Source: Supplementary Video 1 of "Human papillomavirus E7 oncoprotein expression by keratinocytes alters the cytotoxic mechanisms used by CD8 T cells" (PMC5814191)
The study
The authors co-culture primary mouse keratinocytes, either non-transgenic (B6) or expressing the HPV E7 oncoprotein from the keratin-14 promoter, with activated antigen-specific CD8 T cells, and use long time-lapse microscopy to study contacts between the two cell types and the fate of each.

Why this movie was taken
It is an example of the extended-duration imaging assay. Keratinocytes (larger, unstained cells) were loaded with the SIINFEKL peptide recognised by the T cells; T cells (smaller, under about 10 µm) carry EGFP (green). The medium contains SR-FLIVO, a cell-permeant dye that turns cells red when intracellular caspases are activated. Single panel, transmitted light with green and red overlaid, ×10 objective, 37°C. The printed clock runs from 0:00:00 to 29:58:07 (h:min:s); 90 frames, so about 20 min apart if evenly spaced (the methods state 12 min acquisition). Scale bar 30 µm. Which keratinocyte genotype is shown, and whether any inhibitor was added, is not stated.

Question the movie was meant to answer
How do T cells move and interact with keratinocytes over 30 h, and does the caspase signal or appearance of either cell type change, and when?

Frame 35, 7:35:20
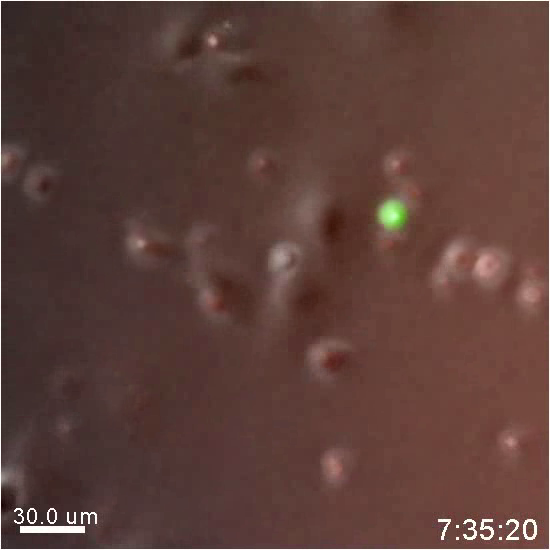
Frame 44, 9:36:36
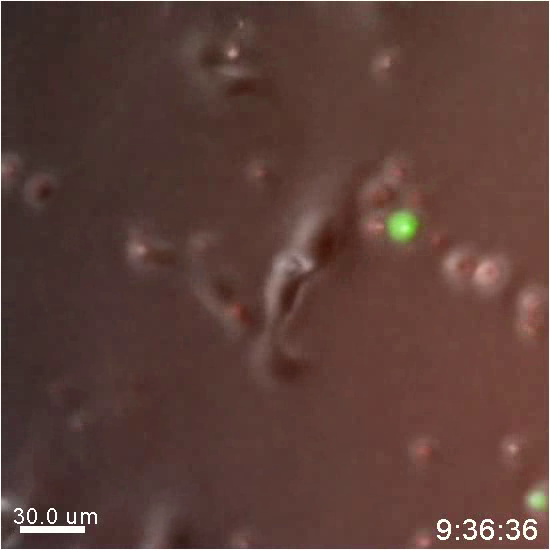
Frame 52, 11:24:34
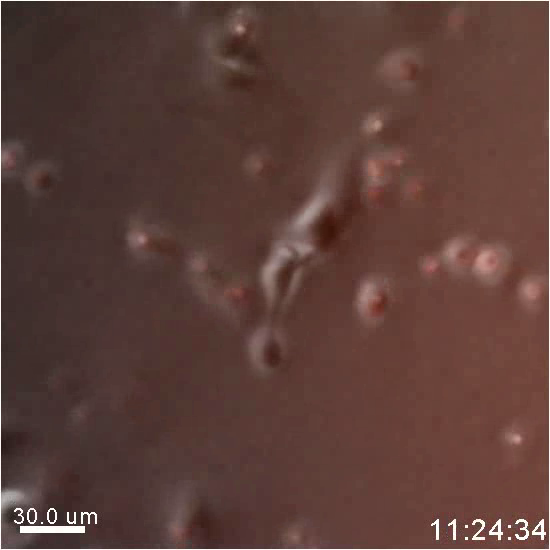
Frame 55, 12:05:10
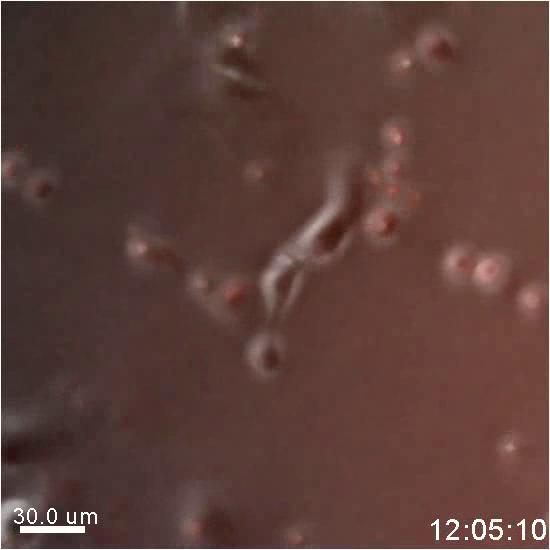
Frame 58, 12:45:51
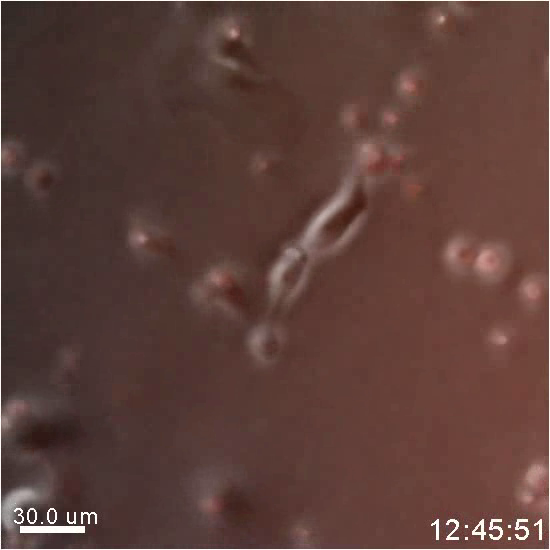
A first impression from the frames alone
A small cell stays wedged between both future caspase-positive keratinocytes for over 20 h and could be an unlabelled or EGFP-negative T cell. Seen in frames: a rounded body appears within the group at about 7:08, roughly 12-13 µm including its bright rim, and is lodged at the keratinocyte junction by 8:56. It later looks smaller, about 7-8 µm, stays between the two cells through both conversions and becomes weakly SR-FLIVO-positive at 28:42. Inference: the statement that no T cell was in contact at conversion rests on EGFP alone. If this body were a T cell that lacked or lost EGFP, it would be in prolonged contact with both cells that convert, and the apparent ten-hour lag would disappear. It could instead be a rounded keratinocyte, a cell fragment or a partly engulfed corpse.

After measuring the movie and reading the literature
Suspected hidden T cell is probably a skin cell
In one movie, one small bright body lodged between two skin cells that later die, suspected of being an unlabelled killer T cell, appears exactly where a third flat skin cell had been and shows no measurable T-cell green, so it is probably that skin cell.

What cannot be tested comes first: there is one body, one movie, no second label and no raw channels, so cell identity here is inferred.

The first reader saw a small refractile body between the two keratinocytes that later become caspase-dye positive, and asked whether it was a T cell without EGFP. If so, the gap between T-cell contact and target death would vanish.

The body is real. It appears between frames 32 and 33, at about 7 h, and is 13-15 um across by frames 35-41. A 6-8 um bead holds the place later. A bright focus links the two in 25 of 25 frames from 38 to 62, but a second focus lies beside it until frame 55, so the bead may be only part of the body. It reddens weakly in the last two frames, together with the upper cell and a bridge to it, while rim controls barely change.

The T-cell reading is unlikely. Three flat cells can be tracked through frames 1-32, and the third (A) ends at the body's site in 3 of 3 forward and 3 of 3 backward runs, apart from frames 10-11 where the T cell covers it. At frame 33 A's shadow is replaced by the body and its two neighbours remain. Arrival on top of A within the 13 min gap is not excluded. Green excess is 0.5-3.4 against 97-106 for a T cell. Some values slightly exceed empty background (99th percentile 2.2) but fall within those of bright unlabelled rims, so very dim EGFP remains possible. T cells were sorted to over 98% GFP-positive, and dying ones are expected to turn red; the body is not red in frames 33-88. From frame 33 no detected EGFP cell comes nearer than 29 um.

The cause of A's rounding is untested. The T cell was within about 17 um of A in frames 2-7, 9-15 and 18-19, but it touched the neighbours too. Both neighbours also contract and turn refractile hours before reddening. Rounding without dye is therefore 3 of 3 in this group and is not evidence of a separate, caspase-silent death.

One side result matters to readers of the paper: the Figure 1E panel labelled '13 h' bears the clock 0:13:22 and matches frame 2; no green cell is in view at 13 h. By my trace, that panel shows contact with A, not with either cell that is clearly red at 30 h.

The nearest paper opened, PMC4011687, already reports keratinocyte death many hours after attachment. What is left is one descriptive detail.

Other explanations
1. EGFP-negative or EGFP-lost T cell (reader's idea), about 0.04. For: size, intimate position, 13 min gaps, green marginally above empty background. Against: appears at the site of a tracked flat cell; T cell +97-106 against +0.5-3.4; T cells sorted to >98% GFP+CD8+; this group scores T-cell death as EGFP loss with SR-FLIVO red, yet the body is not red at f33-88.

2. Late bead is a bleb, fold or lobe of B or C, about 0.3 (late bead only). For: two foci at f40-55; bead reddens together with B and the bridge. Against: left focus present 25 of 25 frames.

3. Corpse of A held or partly engulfed: about 0.2, sub-case of the best explanation. For: shrinks from about 13 to 7 um. Not testable in x10 transmitted light.

4. Mitotic rounding of A: about 0.05. Against: no daughters or respreading seen.

5. Optical edge effect for the early body: under 0.05. Against: round, concentric, stationary in f33-40.

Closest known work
Nearest: PMC4011687 (passages opened), same group and assay. Same: keratinocyte death (SR-FLIVO red) follows T-cell attachment by many hours, average 21 h; dying T cells recognised by EGFP loss and red. Differs: the passages read do not describe a keratinocyte rounding and lodging between two later-dying neighbours. What is left as new: one such cell in one movie, a descriptive detail without mechanism.

PMC8410835 (passages opened): killing by several sublethal T-cell contacts; 1.8 h lag in its lymphoma-derived model. Concerns delayed killing, not this body.

PMC5814191 (source, opened): E7 keratinocyte death under caspase-3 inhibitor, population counts.

Abstracts only: PMC7386628, delayed-onset killing; PMC6695441 and PMC5505699, non-professional phagocytosis and entosis, possible analogues not shown here.

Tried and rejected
Rejected: arrival of a separate body in f30-32 (none seen); drift or repeated frames; whole-image red shift as cause of late redness (rims flat); tracker artefact for A (forward, backward and 3 radii agree). Not rejected: very dim EGFP, since body green is marginally above empty background though within the range of bright unlabelled rims. Dropped from my first version: the suggestion that A's rounding without dye points to an early death, because B and C do the same before turning red. Also narrowed: A was not the T cell's only contact; by eye it also touches B (f16) and C (f21-22). Searches on label loss and caspase-independent rounding found nothing close.

